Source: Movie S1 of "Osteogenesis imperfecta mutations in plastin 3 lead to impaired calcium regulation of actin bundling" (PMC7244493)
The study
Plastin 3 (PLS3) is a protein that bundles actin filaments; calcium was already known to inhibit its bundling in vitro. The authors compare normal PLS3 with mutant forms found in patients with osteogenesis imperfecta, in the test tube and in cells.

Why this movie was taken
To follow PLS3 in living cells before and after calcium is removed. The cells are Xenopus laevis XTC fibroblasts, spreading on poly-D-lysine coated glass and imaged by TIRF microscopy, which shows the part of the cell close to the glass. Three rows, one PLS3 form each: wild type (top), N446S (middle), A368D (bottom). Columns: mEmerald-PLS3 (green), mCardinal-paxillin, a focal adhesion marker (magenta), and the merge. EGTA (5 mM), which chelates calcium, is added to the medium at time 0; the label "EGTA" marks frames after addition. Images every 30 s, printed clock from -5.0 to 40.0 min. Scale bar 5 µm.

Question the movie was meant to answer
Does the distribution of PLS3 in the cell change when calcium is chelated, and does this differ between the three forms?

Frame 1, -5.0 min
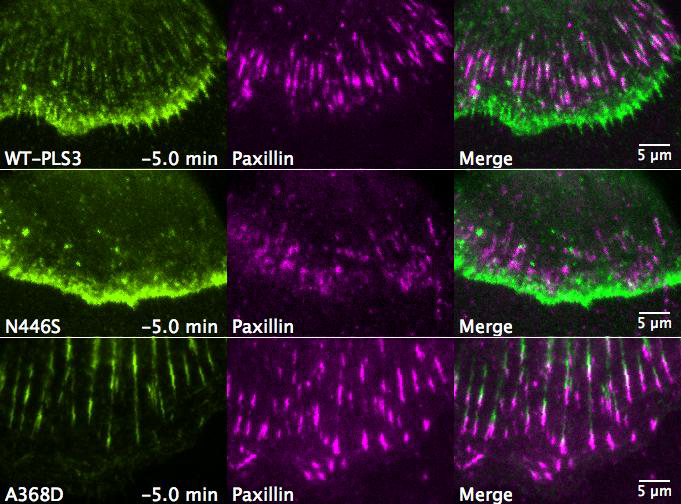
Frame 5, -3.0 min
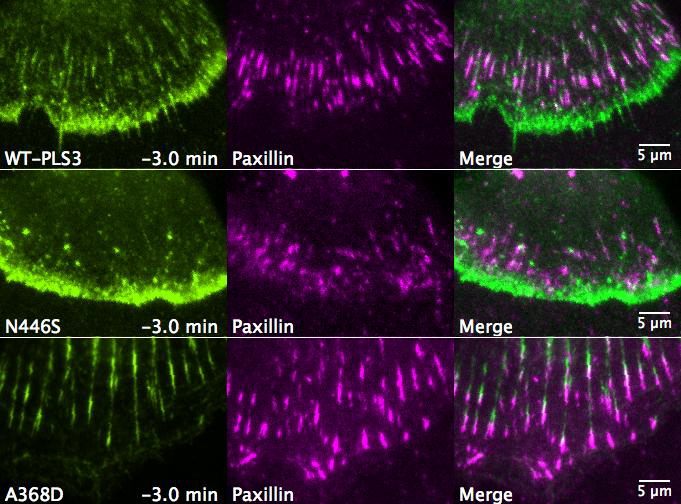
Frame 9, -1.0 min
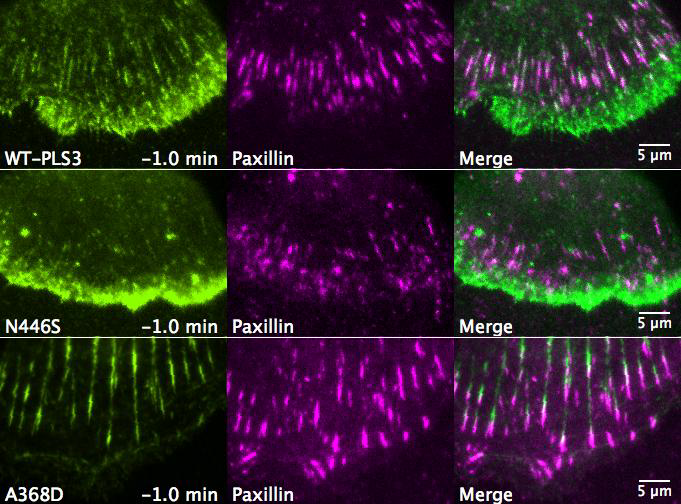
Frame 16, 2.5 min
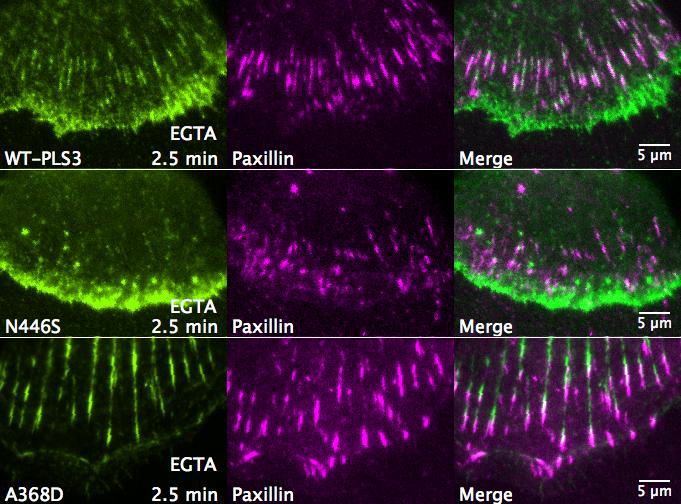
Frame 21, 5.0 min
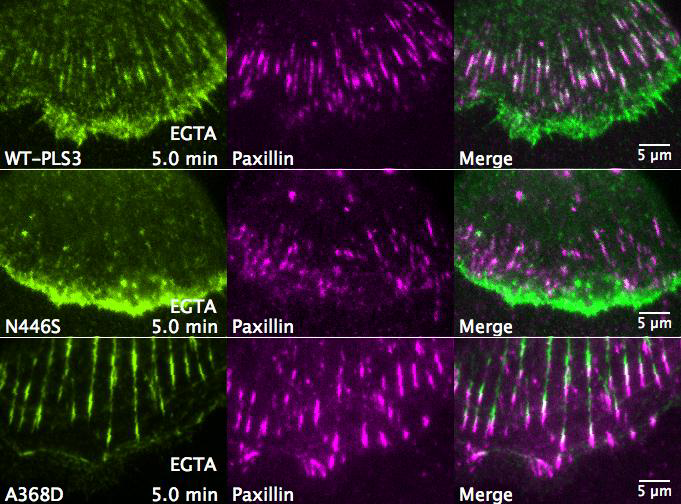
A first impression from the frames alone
The three forms look like one edge-to-bundle sequence at different stages: A368D already there, wild type early, N446S late. Seen: A368D lines bundles from the first frame. The wild-type dense edge band is already looser by 8.5-16.5 min. N446S keeps a dense edge until about 22 min, then dims there while several thin lines appear on adhesions (23-28 min) and are clearest at 38.5-40 min. Known: calcium inhibits PLS3 bundling in vitro, and EGTA outside the cell should lower cytosolic calcium slowly. Inference: the forms may differ mainly in the calcium level at which they switch from edge actin to adhesion-linked actin, with N446S needing the lowest. The lag would then be informative, rather than N446S being simply unresponsive. Against this, wild-type bundle gain began before EGTA and later partly reversed, and there is one cell per form with no untreated control.

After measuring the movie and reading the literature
Three plastin forms ordered by calcium sensitivity
In one cell of each kind, three forms of an actin-bundling protein sit at different balances between the cell's edge and its adhesions, and the most calcium-sensitive form moves later, but the movie cannot show that each form switches at its own calcium level.

The claim needs a calcium reporter, mock addition and many cells. None is available, and two tests that could be run came out against it. Everything below is one cell per form.

PLS3 divides between branched actin at the cell's edge and bundled actin at adhesions. The first reader proposed one sequence at three stages, each form switching at its own calcium level, with the lag of N446S as the clue.

Seen: the order of states. Before EGTA the adhesion/edge ratio was 0.38 for N446S, 0.63 for wild type and 3.83 for A368D; at the end 0.72, 1.49 and 5.11. N446S does respond: line contrast on adhesions rose from about 3 to 10.5, in 8 of 9 strips of the cell.

Seen, with weak support: N446S is later. Half-rise came at 9-12.5 min against -1 to 4.5 min for wild type, in 3 of 3 masks, but intervals separated in only 1 of 3. N446S was the only form not rising before EGTA. Its change was gradual rather than a switch at 22-28 min: edge/interior first dropped near 9 min (5 of 6 settings), partly recovered, and fell again at 37-40 min. Early clipping (7% of edge pixels) hid some dimming. Not all measures agree: simple adhesion-minus-ring contrast fell and left-side colocalisation barely changed.

Against the threshold reading: wild-type edge loss ran at -0.059 per min before EGTA and -0.055 after, and its adhesion contrast rose fastest before EGTA. A368D, which calcium hardly inhibits in vitro, was not 'already there': its contrast rose from 16 to 29, starting before EGTA. Spreading, adhesion maturation or changing signal level therefore contributes; which one is untested. Cells had spread for about 30 min, and no mock addition is described.

The source paper has the biological core: redistribution of wild type and N446S, no significant change for A368D (n=10), tenfold different calcium sensitivities, and a model in which N446S is inhibited by calcium too low to inhibit wild type. Its Fig. 5a and 5c show the N446S delay as images. It never called N446S unresponsive.

What is left is using lag as a readout of calcium sensitivity in the cell: a fair inference from the paper's titration, untested. If bulk resting calcium is near 0.1 uM (general knowledge), both sensitive forms should be mostly active at rest, so local calcium would have to matter. I rate it low: a restatement of the published model with kinetics this movie cannot support.

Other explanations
1. Spreading time and adhesion maturation independent of EGTA (about 20% as main cause of the timing). For: imaged from about 30 min after plating; WT and A368D rise before EGTA; N446S edge advances from row 127 to 140. Against: N446S did not rise before EGTA; the paper's ratios (n=10) change for WT and N446S but not A368D, though elapsed time per measurement is not stated.
2. Graded calcium switch that sets the lag (about 15%). For: in vitro order; N446S later in 3 of 3 masks. Against: WT and A368D time courses; 1 cell per form; no calcium measured.
3. Display, focus or signal level (about 10% as main, contributory otherwise). For: clipped N446S edge; interior rise at 11-13 min; A368D mean brightness 23 to 42; dividing by median intensity moves A368D half-rise from 5.5/7.5/1.5 to 2.5/3.5/-5 min. Against: N446S sharpness steady across the step; the same division leaves N446S at 8.5-13 min.
4. EGTA side effect such as proton release (about 5%). Acid pH moves plastins towards adhesions in XTC cells. Untested; cannot explain a pre-EGTA onset.
Figures are judgements and overlap.

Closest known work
PMC7244493 (source, opened): nearest. Same states, calcium ordering, redistribution and model. Left over: only ordering the forms by time of switching, which this movie does not establish.
PMC7859272 (opened at passages): authors' review restating the same; no lag in the passages seen.
PMC8257523 (opened at passages): review citing hypo/hypersensitive mislocalisation; no kinetics in the passages seen.
PMC12309418 (opened at passages): pH moves PLS2/3 between actin structures in XTC cells; different trigger, a rival.
PMC7159923 (abstract only): calcium influx near adhesions drives their disassembly; not plastin.
PMC7511357 (abstract only): T-plastin in active protrusions; not calcium.

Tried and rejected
First segmentation flooded the panel and gave NaN; redone on label-free left columns. Whole-pixel adhesion minus ring contrast was flat or falling for N446S (21.2 to 18.0), against an adhesion gain; green puncta probably contaminate it, so an oriented line filter was used and repeated with three masks. A368D right-side correlation fell (0.52 to 0.30), also against a simple rise. Left-side N446S correlation showed no clear rise. Sigmoid midpoints of N446S correlation were too loose to use. Protrusion speed did not consistently track edge PLS3 (correlation -0.18 to 0.41).

